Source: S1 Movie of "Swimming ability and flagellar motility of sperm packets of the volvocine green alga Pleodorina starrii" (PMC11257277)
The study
The authors film and measure swimming and flagellar beating in three flagellated forms of a male strain of this colonial green alga: asexual colonies, sperm packets (bundles of small biflagellate male gametes) and single dissociated sperm.

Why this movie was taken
It shows the flagella of freely swimming sperm packets, seen from the side. The packets come from the unisex male strain P7, induced in medium without nitrogen. Imaging is dark-field with a 10× objective and white mercury-lamp light, in a chamber between slide and coverslip. There is no fluorescent label; bright signal is scattered light, so cell bodies may look saturated and flagella appear as fainter fine lines. Single panel, scale bar 50 µm. The methods give 1,000 fps for high-speed recording of flagella, and the caption gives playback at 1/50 of real speed. No clock is printed, and many file frames are repeats.

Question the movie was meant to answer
How does a free sperm packet swim, where are its flagella relative to the direction of travel, and how do they move together?

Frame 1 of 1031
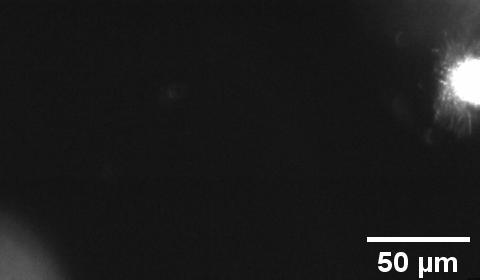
A sperm packet of *Pleodorina starrii* is a bundle of small male gametes, each with two flagella, that swims as one body. From other work on this alga, nitrogen starvation makes cells of a male colony divide repeatedly into such packets, which swim to female colonies and break up there into single sperm. Each flagellum is driven by dynein motors sliding microtubules in its axoneme. At this size viscosity dominates and nothing coasts, so the packet advances only while its flagella push or pull more fluid one way than the other over each beat. Dozens of flagella must therefore act in compatible directions, and the movie tests where they sit relative to travel and whether they beat together.

At present one packet is only partly in view. Its packed cells scatter enough light to saturate, hiding individual sperm in a body roughly 25 µm across, while many fine flagella fan out from the exposed side and below, some nearly straight and others blurred together. The hidden far side leaves open whether flagella cover the whole packet or one face, and a single frame cannot show heading or beat phase. The broad glows at two corners are probably other packets or colonies out of focus.

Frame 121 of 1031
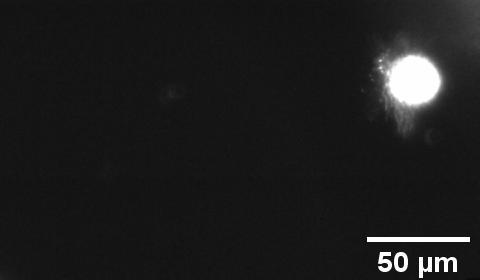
The packet swims with its flagella in front, so they pull the body forward through the water. It moves about 30 µm, a little more than its own diameter, toward the flagellated face, in gentle pulses rather than at one pace. This settles the earlier uncertainty about the far side: the trailing face now in view shows no flagella, which arise from the leading face and spill along both flanks. That fits sperm packed side by side with their flagellar ends facing the same way.

The flagella keep changing posture, from widely splayed on both flanks to a swept bundle on one, with bright points ahead that are probably bends or shafts seen end-on. Neighbours often lie parallel, suggesting local coordination, but the two flanks differ and synchrony is not established. The likely stroke is an outward and rearward sweep, then a bent recovery forward. Taking each file frame as one exposure at 1,000 fps, this took about 120 ms, a speed near 0.25 mm/s.

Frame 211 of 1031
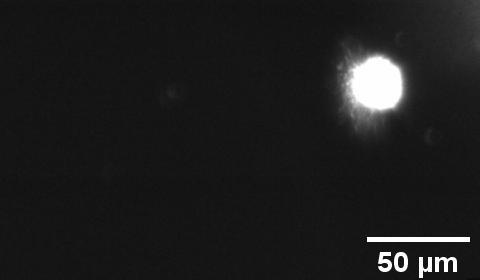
The packet keeps swimming with its flagellated face forward, moving about 18 µm, nearly straight, at about 0.20 mm/s if each file frame is one millisecond. Sustained travel this way strengthens the case that the flagella pull the body, and none appear on the trailing face.

Its advance is strongly pulsed. The packet never stops or backs up, but it slows three times to about 0.1 mm/s and speeds up between, to roughly 0.3 mm/s, about every 33 ms. Flagella on the two flanks pass through the sideways posture within about 6 ms of each other, close to each surge, with more forward-reaching postures between. The pulses therefore probably come from many flagella on both flanks making their power strokes together. Bright points ahead of the leading face come and go, consistent with bent flagella in recovery.

The body outline becomes more faceted, with a small notch near the rear shoulder. The packet may be rolling and presenting different sperm at its edge, but saturation hides any landmark that could confirm this.

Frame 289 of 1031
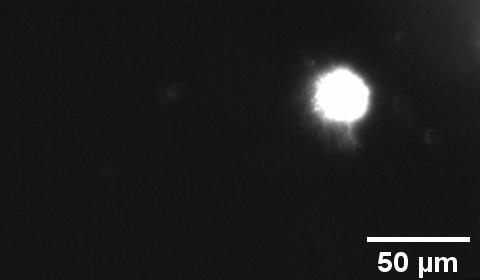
The packet still pulls itself flagella-first, and its lower flank now shows a clear version of the proposed power stroke. Late in the interval, flagella there go from splayed forward, to a parallel row standing out sideways, to a bundle trailing rearward in about 20 ms, while the body keeps advancing. The bundle moves several micrometres rearward through the water. Many neighbours share the same lean, so they probably beat at similar phase. The opposite flank makes matching sweeps about 6 ms later, less boldly, so the two sides are nearly in step here.

Net travel is about 18 µm, or 0.23 mm/s with one millisecond per file frame, but it is uneven. Early on, the packet slows to about 0.07 mm/s, then surges to nearly 0.4 mm/s as flagella on both flanks reach the sideways posture, before slowing again. Many flagella were probably recovering together during the slow phase. The path also bends slightly toward the lower flank, perhaps from unequal pull or a helical course.

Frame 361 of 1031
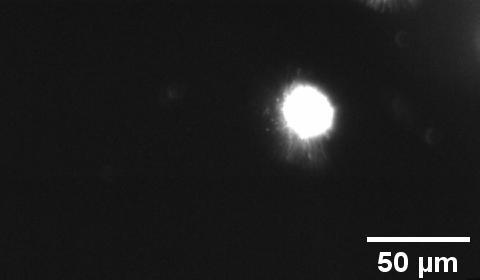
The packet keeps pulling itself flagella-first, covering about 18 µm at much the same pace as before. Its advance again looks uneven: the first step is only about 2 µm, against roughly 3–4 µm for most others. During it, the lower-flank flagella go from trailing rearward to a broad fan reaching sideways and forward, as expected of recovery. A milder slowing again ends with them reaching forward. This repeat modestly supports pulsed thrust, though glare and sparse sampling prevent a beat-rate estimate.

The flanks are not locked together. Both reach forward at one point; then the lower row stands sideways while the opposite flank still reaches forward, and later that flank looks more upright, perhaps starting its power stroke. The path swings toward the lower flank, then partly levels out, which fits unequal pull or a helical course.

A second flagellated body, probably another packet, enters at the upper edge with flagella foremost, but most of it is still hidden.

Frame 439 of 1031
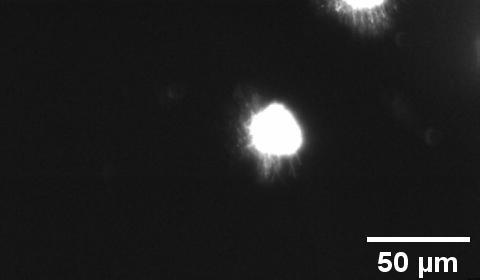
The packet now shows its clearest beat cycle yet, with both flanks roughly in step. Twice, flagella on both sides reach forward together, some with curved tips. Each time they next sweep out sideways, the body surges to about 0.3 mm/s, as expected of a shared power stroke. Between the surges, as the flagella trail and return forward, it slows to about half that speed.

This softens my earlier remark that the flanks are not locked: they can coordinate, at least at times. In the later beats the opposite flank follows the lower one by only about 6 ms. The lower flank passes the sideways posture every 34–38 ms, taking one millisecond per file frame, which suggests roughly 26–30 beats per second.

Net travel is again about 18 µm, drifting toward the lower flank. The second body, probably another packet, emerges further with a fringe of near-parallel flagella on its leading side, so it too appears to be pulled from the front.

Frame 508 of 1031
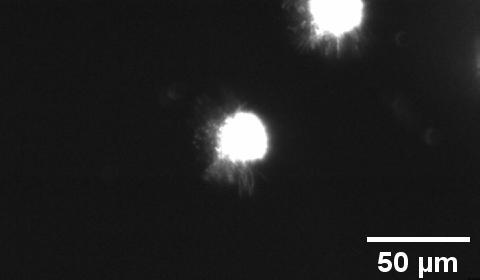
The packet keeps pulling itself flagella-first, and another two beat cycles support thrust from a sideward sweep. The flagella reach forward in a broad arc, and as both flanks next stand out sideways the body surges to nearly 0.4 mm/s, from about half that just before. The cycle before brings a smaller surge, to about 0.28 mm/s, again close to the lower flank's sideways posture. Postures recur after about 33–36 ms with one millisecond per file frame, or close to 30 beats per second.

Coordination is still partial. On the lower flank, front flagella sometimes reach forward while those behind stand sideways, as a phase difference along the flank would produce, though it does not prove a travelling wave. The path bends toward the lower flank, then levels out, again fitting unequal pull or a helix.

The second body, about 26 µm wide, is almost certainly also a packet. It advances roughly 19 µm, slightly faster than the first, with flagella on its leading side repeatedly bunching and fanning.

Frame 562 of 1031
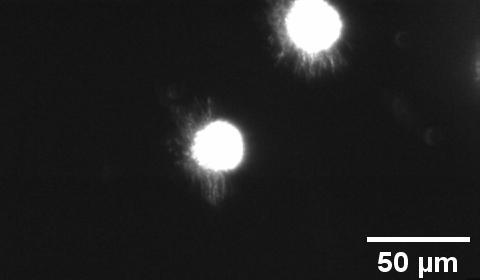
The packet keeps pulling itself flagella-first, and its lower flank shows another beat of much the same length. Flagella there gather from a forward fan into a sideways bundle, spread forward again, then regather until, at the end, they stand in a nearly parallel row. The sideways posture recurs after about 35 ms with one millisecond per file frame, supporting close to 30 beats per second. A few flagella on the opposite flank are upright at the end, but most of that flank still leans forward, so a shared stroke is uncertain.

Net travel is about 13 µm, near 0.24 mm/s. After an early slow spell the pulses are weaker, mostly 0.2–0.3 mm/s, and the fastest moment falls while the lower flank is spread forward. Other flagella were therefore probably pulling then, as they would if different regions had drifted out of step. Bright points return ahead of the body as flagella reach forward, fitting bends in recovery.

The second packet, now almost wholly visible, advances about 14 µm. Many flagella project in near-parallel from its leading face, independently supporting frontal pulling.

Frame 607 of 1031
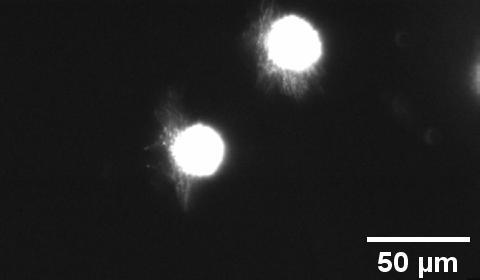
The packet pulls itself through what looks like one lower-flank beat, fast at first and slower in recovery. From the sideways posture it covers nearly 5 µm in the first third of the interval. Its lower-flank flagella then fan forward and it makes only about 2.7 µm in each of the other thirds, slowing to about half its earlier speed. At the end, the lower-flank flagella have gathered into a narrow sideways bundle and the advance picks up again, as a new power stroke would produce. The opposite flank's flagella gather too but lean further forward, so they are probably later in phase.

Sideways postures recur after about 42–45 ms with one millisecond per file frame, so this beat is slower, near 22–24 per second. Bright points ahead as the flank stands sideways suggest that flagella at the front are in another phase.

The second packet advances about 13 µm, against 10 µm, also flagella-first. The first packet's outline stays five-sided for about 35 ms before rounding off, slow enough that a turn remains possible, though nothing proves it.

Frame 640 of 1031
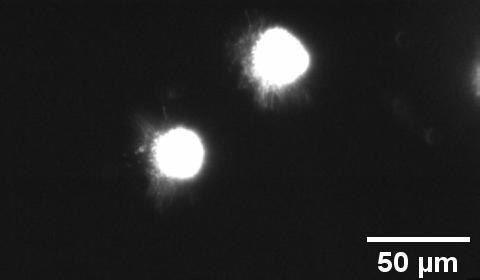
The first packet completes a power stroke and then recovers, advancing fastest during the stroke. Its lower-flank flagella start as a sideways bundle and swing back past the body's midline. They move slightly rearward through the water while the body goes forward, the clearest sign yet that they push fluid backward to pull the packet. The opposite flank sweeps sideways somewhat later, so the two sides share only part of this stroke.

The body peaks near 0.37 mm/s early in the sweep, then settles to about 0.22 mm/s as the flagella fan forward and those ahead show bright points, fitting bent recovery. About 33 ms after the stroke began, with one millisecond per file frame, the lower flank is still angled forward. This fits a beat of about 40 ms, or 25 per second.

The second packet also travels flagella-first, about 9 µm. Its rear becomes pointed and stays so over the last few samples, perhaps from a tilt or protruding sperm, though saturation hides which.

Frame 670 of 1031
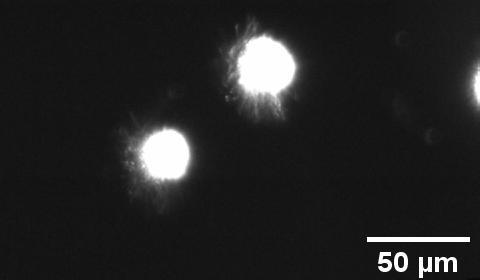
The second packet now gives the clearest view yet of a power stroke. Its lower-flank flagella gather into a bundle slightly ahead of the body's midline and sweep past it. Their outer parts move about 5 µm rearward through the water, and the body surges during the sweep: it covers nearly 5 µm in the middle third of the interval, peaking above 0.4 mm/s, against less than 2 µm in each of the other thirds. By the end, a bundle still trails while others fan out and the opposite flank's flagella stand sideways, so recovery is probably staggered. Bright points persist at the leading face.

The first packet advances about 7 µm much more evenly, near 0.25 mm/s before slowing at the end, as its lower flank swings from forward-leaning toward sideways. It shows no comparable surge, so nothing here suggests that the two packets beat together.

The second packet's pointed rear rounds off within about 10 ms, weakening my suggestion of a tilt or protruding sperm.

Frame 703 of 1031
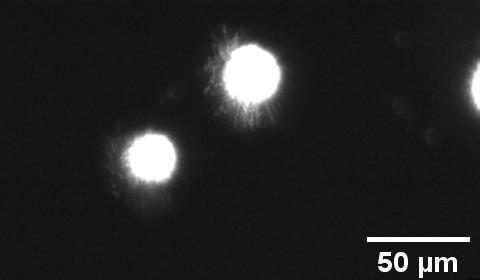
The second packet recovers from its last power stroke and prepares another. Its trailing lower-flank bundle breaks up as flagella near the front bend close to the body in bright, curved tufts. They then reach forward, and at the end many stand sideways again. Folding near the surface should reduce backward drag. The opposite flank also goes from sideways to forward-leaning and back in about 25–30 ms with one millisecond per file frame, so its beat may be somewhat faster than that of the lower flank.

The first packet advances at about 0.16 mm/s while its lower flank splays forward, then doubles to about 0.3 mm/s as those flagella gather sideways, and at the end almost stalls, near 0.05 mm/s, with bright points ahead. Total travel is about 7 µm, against 8 µm for the second.

The second packet advances more evenly, and its lower flank is recovering during the first one's surge, so each packet keeps its own rhythm. Another bright body, still unidentifiable, is edging into view behind them.

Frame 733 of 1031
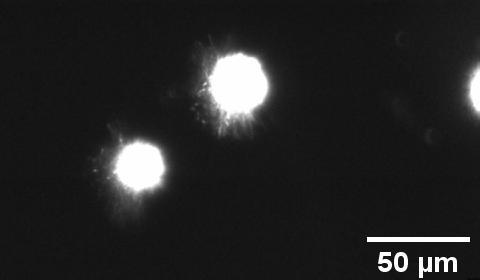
The second packet completes a power stroke and shows recovery travelling forward along its flank. Its lower-flank flagella sweep from sideways into a parallel row leaning rearward as the body surges to about 0.38 mm/s. Those nearer the front are already bending into bright tufts against the surface, and the body slows to about 0.15 mm/s. The tufts then open into scattered bright points that spread forward, as unfolding flagella would produce. By the end the flank stands sideways again, angled slightly forward. Front flagella therefore recover before those behind them, which favours a phase difference along the flank.

The first packet's lower flank goes from sideways through a forward fan to another sideways bundle in about 30 ms with one millisecond per file frame, or roughly 30 beats per second. Its fastest advance, however, comes during that fan, so this flank alone does not set body speed.

Both packets travel flagella-first, about 7–8 µm, veering toward the lower flank before levelling out, probably from changing thrust balance. The third body barely moves.

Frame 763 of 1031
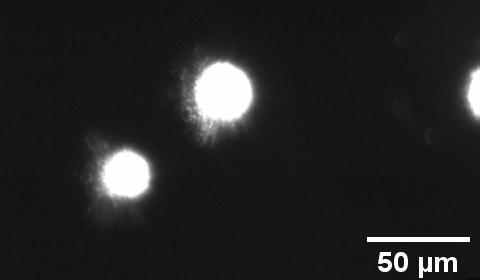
The second packet repeats its power stroke and staggered recovery, strengthening the case for a phase difference along its flank. Its lower-flank flagella sweep from sideways into a near-parallel row leaning rearward, and their outer parts move about 6 µm rearward through the water. While that row still trails, flagella nearer the front already curl close to the body. Bright points, probably bends, persist there until a bundle reaches out and forward again. The body covers a little over 3 µm in the first 10 ms, during the sweep, and about 2.7 µm in each 10 ms after it, so staggering keeps its pull fairly even. The opposite flank is still angled forward while the lower row trails, so the two flanks are not in step.

The starting posture nearly returns after 30 ms with one millisecond per file frame, so the beat is close to 30 per second.

The first packet also advances evenly while its lower flank thins from a sideways bundle and fans forward, so other flagella probably sustain its pull. Both packets travel flagella-first, about 8 µm; the third body edges in by about 1 µm.

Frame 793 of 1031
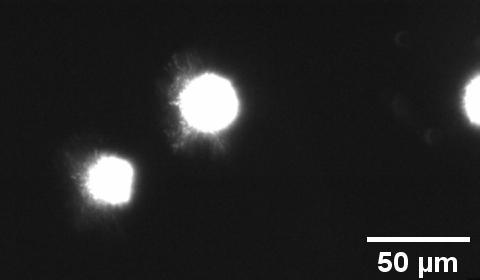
The second packet makes a full power stroke that visibly drives fluid backward. Its lower-flank flagella start as a forward-leaning bundle, stand sideways, then trail rearward. In about 22 ms, with one millisecond per file frame, the outer bundle moves roughly 10–12 µm rearward relative to the body; because the body advances about 6 µm meanwhile, that is some 3–6 µm through the water. As this bundle still trails, flagella nearer the front curl into bright tufts against the surface, then fan forward, so recovery is again staggered front to rear. A posture close to the starting one returns after 30 ms, supporting roughly 30 beats per second. The opposite flank stays mostly forward-leaning and shows no equally clear sweep.

The first packet advances at about 0.22 mm/s while its flagella reach forward, then nearly 0.35 mm/s as its lower flank stands more sideways. Its trailing face flattens and stays so for about 15–20 ms. It may be turning a plate- or bowl-like packet edge-on, though saturation leaves this uncertain. Both packets travel flagella-first, 8–9 µm.

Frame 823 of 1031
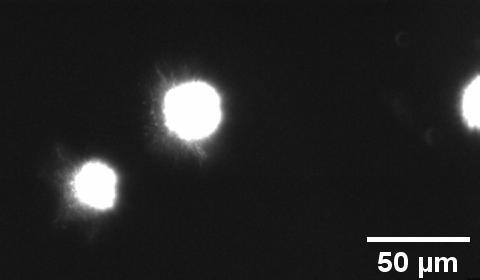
The second packet completes a power stroke on its lower flank while its front and opposite flank appear to recover, again with the two sides out of step. Lower-flank flagella gather from a forward-leaning tuft into a narrow sideways bundle, then trail and thin out; the outer bundle moves about 5–9 µm rearward through the water as the body advances about 9 µm. Meanwhile, bright tufts, probably bent flagella, appear against the body near the front, and by the end straight flagella on the opposite flank reach forward. This staggering probably helps keep the body's advance fairly even.

The lower flank is still trailing after 30 ms with one millisecond per file frame, so this beat lasts longer, perhaps nearly 40 ms. My 30 per second was probably slightly high for this beat.

The first packet covers about 5 µm in the first half but less than 3 µm in the second, when flagella on both flanks reach forward, as expected of recovery shared by many flagella. Its trailing face stays somewhat flattened, leaving a bowl or plate seen edge-on possible. Both packets still travel flagella-first.

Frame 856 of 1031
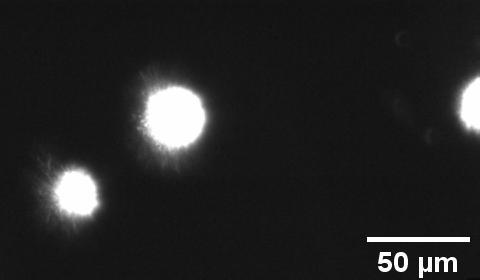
The second packet finishes recovering its lower-flank flagella and starts another power stroke. Its trailing bundle disperses as a bright curl appears against the leading face, probably flagella folded near the surface. Bright points then spread ahead, and the flank gathers into a forward-leaning tuft that swings sideways by the end. The opposite flank remains mostly upright to forward-leaning without a matching sweep, so the two sides still look out of step.

A similar forward-leaning tuft began the previous stroke about 40–45 ms earlier with one millisecond per file frame. That favours roughly 22–25 beats per second on this flank, though the two tufts may not be the same flagella.

Both packets travel flagella-first, about 9 µm, without a clear pause. The second slows slightly, to about 0.23 mm/s, as its flagella recover and reaches 0.3 mm/s as they stand sideways. The first picks up from about 0.18 to over 0.3 mm/s as the next strokes begin, then runs fairly evenly. Its flattened rear becomes rounder, weakening my bowl or plate interpretation.

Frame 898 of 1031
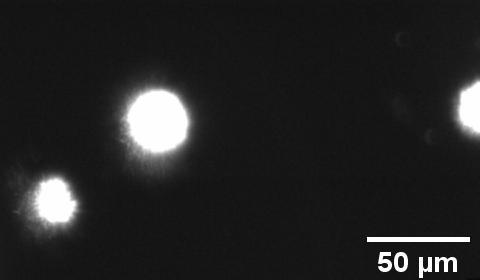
Both packets keep pulling themselves flagella-first, and the second moves past the power stroke it had begun into recovery. Its sideways lower-flank row breaks up into a fainter forward fan within about 15 ms with one millisecond per file frame, while bright points, probably bends, appear ahead of the leading face and come and go. As they do, the body slows from about 0.3 to 0.16 mm/s, then recovers, as pulsed thrust would produce. Its flagella then merge into a diffuse fringe as the body outline becomes smoother. The packet has probably drifted out of the focal plane, perhaps on a helical course, so the fading fringe does not show that beating weakened, and I cannot time the next stroke from it.

The second packet advances about 9 µm and the first about 12 µm, the first without a clear pause, as staggered strokes would allow. On the first, the flagella end reaching forward. Its trailing edge becomes notched, then pointed, and stays irregular for roughly 30 ms. Individual sperm showing at the rim or a slow turn could explain this, but saturation hides which.

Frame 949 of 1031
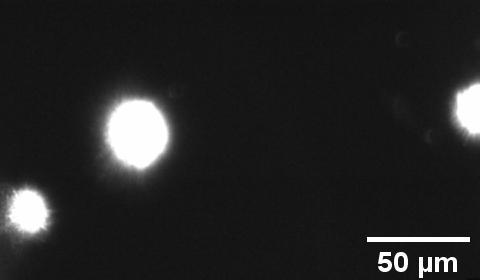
Both packets keep pulling themselves flagella-first, and the second shows another weakly resolved power stroke and recovery. Early on, flagella on its lower flank form a near-parallel row standing sideways to slightly rearward. The row then dissolves into a diffuse forward haze, and a short bright tuft, probably flagella bent near the surface, appears briefly at the leading face. This shows that beating continued through the blur noted last time, though the fringe is again too faint at the end to time the next stroke.

The second packet advances about 11 µm in pulses: it slows to about 0.17 mm/s, speeds up to 0.3, then slows again about 30 ms after the first slowing, with one millisecond per file frame. The beat therefore persists in its motion even where the flagella cannot be resolved. The first covers about 14 µm, slowing late to about 0.1 mm/s and regaining speed at the end. Recovery followed by a new stroke could explain this, but its leading flagella are running out of view.

The second packet's outline changes from round to elongated across its path, about 30 by 34 µm, over several samples. Defocus alone should enlarge it more evenly, so it is probably also turning, although saturation hides the sperm that could prove this.

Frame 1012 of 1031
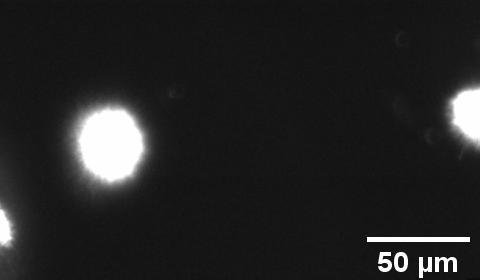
Both packets keep swimming in the direction of their flagellated faces, so the pulling arrangement holds even as their flagella become hard to follow. The second advances about 14 µm, near 0.22 mm/s with one millisecond per file frame. Its speed still swings between about 0.14 and 0.3 mm/s, and fine lines stand out below the body before dissolving into haze, so beating evidently continues although its phase is unreadable. The body now appears larger along both axes, about 31 by 35 µm, with a wider glow. That is better explained by movement out of focus than by growth, and leaves my suggestion of turning unconfirmed.

The first packet moves mostly out of the field without stopping; its visible rear slows, then travels faster in the second half, probably reflecting uneven thrust.

The third body drifts only a micrometre or two, but a thin filament on its lower side extends straight outward, shortens until it is hidden, then bends out and extends again. The cycle takes about 38 ms, so this is a flagellum beating near 26 times per second, the clearest single-flagellum rhythm here. Whether the body is a packet or an asexual colony remains unclear.

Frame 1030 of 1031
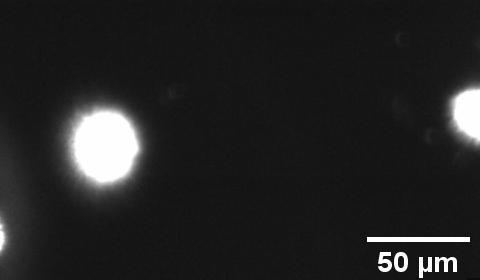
Both packets are still pulling themselves flagella-first as the movie ends. In about 18 ms with one millisecond per file frame, the second advances roughly 3 µm, near 0.18 mm/s. That is below its earlier average, but so short an interval captures only part of a beat. A soft fringe persists on its leading side, where individual flagella and beat phase cannot be read out of focus. Its rear carries a small point that lasts several samples, perhaps a sperm at the rim or a slight turn.

The first packet's rear is still in view, receding about 3–4 µm, and a filament, probably one of its flagella, shows briefly beside it. The third body hardly moves, while its single fine flagellum shortens out of sight and emerges again by the end, repeating its earlier rhythm of about 38 ms.

Overall, the movie supports frontal pulling by flagella whose neighbours sweep together while other regions often beat at different phases. Beat frequency is roughly 25–33 per second, similar to the mean of 33 per second measured for held *Volvox* somatic cells [PMC4113993].

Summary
A sperm packet swims as one body. Its sperm sit side by side, and their flagella project from one face that leads and pulls. Times assume 1,000 fps with one exposure per file frame. The first packet entered at 0 ms, crossed the field at about 0.24 mm/s and was nearly out of view at 1,030 ms. A second, probably larger packet came into view from about 350 ms and swam the same way. Flagella swept from forward-leaning, through sideways, to trailing. They then appeared to bend close to the body and reach forward again. Bundles moved about 3–9 µm backward through the water as the second packet advanced, clearest at about 645–820 ms. Both packets advanced in pulses, mostly between 0.1 and 0.4 mm/s, about every 30–36 ms. Similar flagellar postures recurred every 30–40 ms, and one flagellum on a third body cycled in about 38 ms, so beating is roughly 25–33 per second, similar to held *Volvox* somatic cells (mean 33 per second) [PMC4113993]. The second packet's flagella blurred out of focus from about 870 ms.

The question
Largely answered. Flagellar position and direction of travel are clear: both packets move flagella-first, with flagella on the leading face and flanks and none seen on the trailing face (frames 439, 670 and 823). Frontal pulling is well supported by the rearward sweeps and recoveries in frames 593–856 and by speed pulses at the beat rhythm. Coordination is partial. Neighbours form parallel rows or bundles and sweep together. In the first packet the two flanks were nearly in step around frames 145–290 and 395–445, but roughly half a beat apart around 541–619 and 701–779. In the second, the leading face was about half a beat away from the lower flank. Saturated bodies and one side view prevent individual flagella from being followed, so neither a travelling wave nor packet-wide synchrony is proven. Rolling could not be established.

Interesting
1. Flagella near the front of the second packet's flank folded while those behind still trailed, repeatedly in frames 680–823. This could be a wave of phase that smooths thrust, perhaps through fluid coupling. Moderately sure of the stagger, unsure of a wave. Test: track every exposure at higher magnification, and vary viscosity.

2. The packets approached to roughly 60 µm between centres (around frame 823), then their paths bent apart, to 65 µm by frame 949. Swimmers that pull from the front push water outward at their sides, so they could repel each other; helical paths or different depths could also explain it. Low confidence from one pair. Test: track many pairs in three dimensions with flow tracers, against lone packets.

3. The second packet looked wider (about 29 against 25 µm when each was near mid-field) and went about 10% faster over frames 670–823, but the first was faster after frame 856 as the second left focus. The second may contain more sperm, and so more flagella. Low confidence, because glare, focus and steep paths affect both width and apparent speed. Test: count stained nuclei in packets of measured speed.

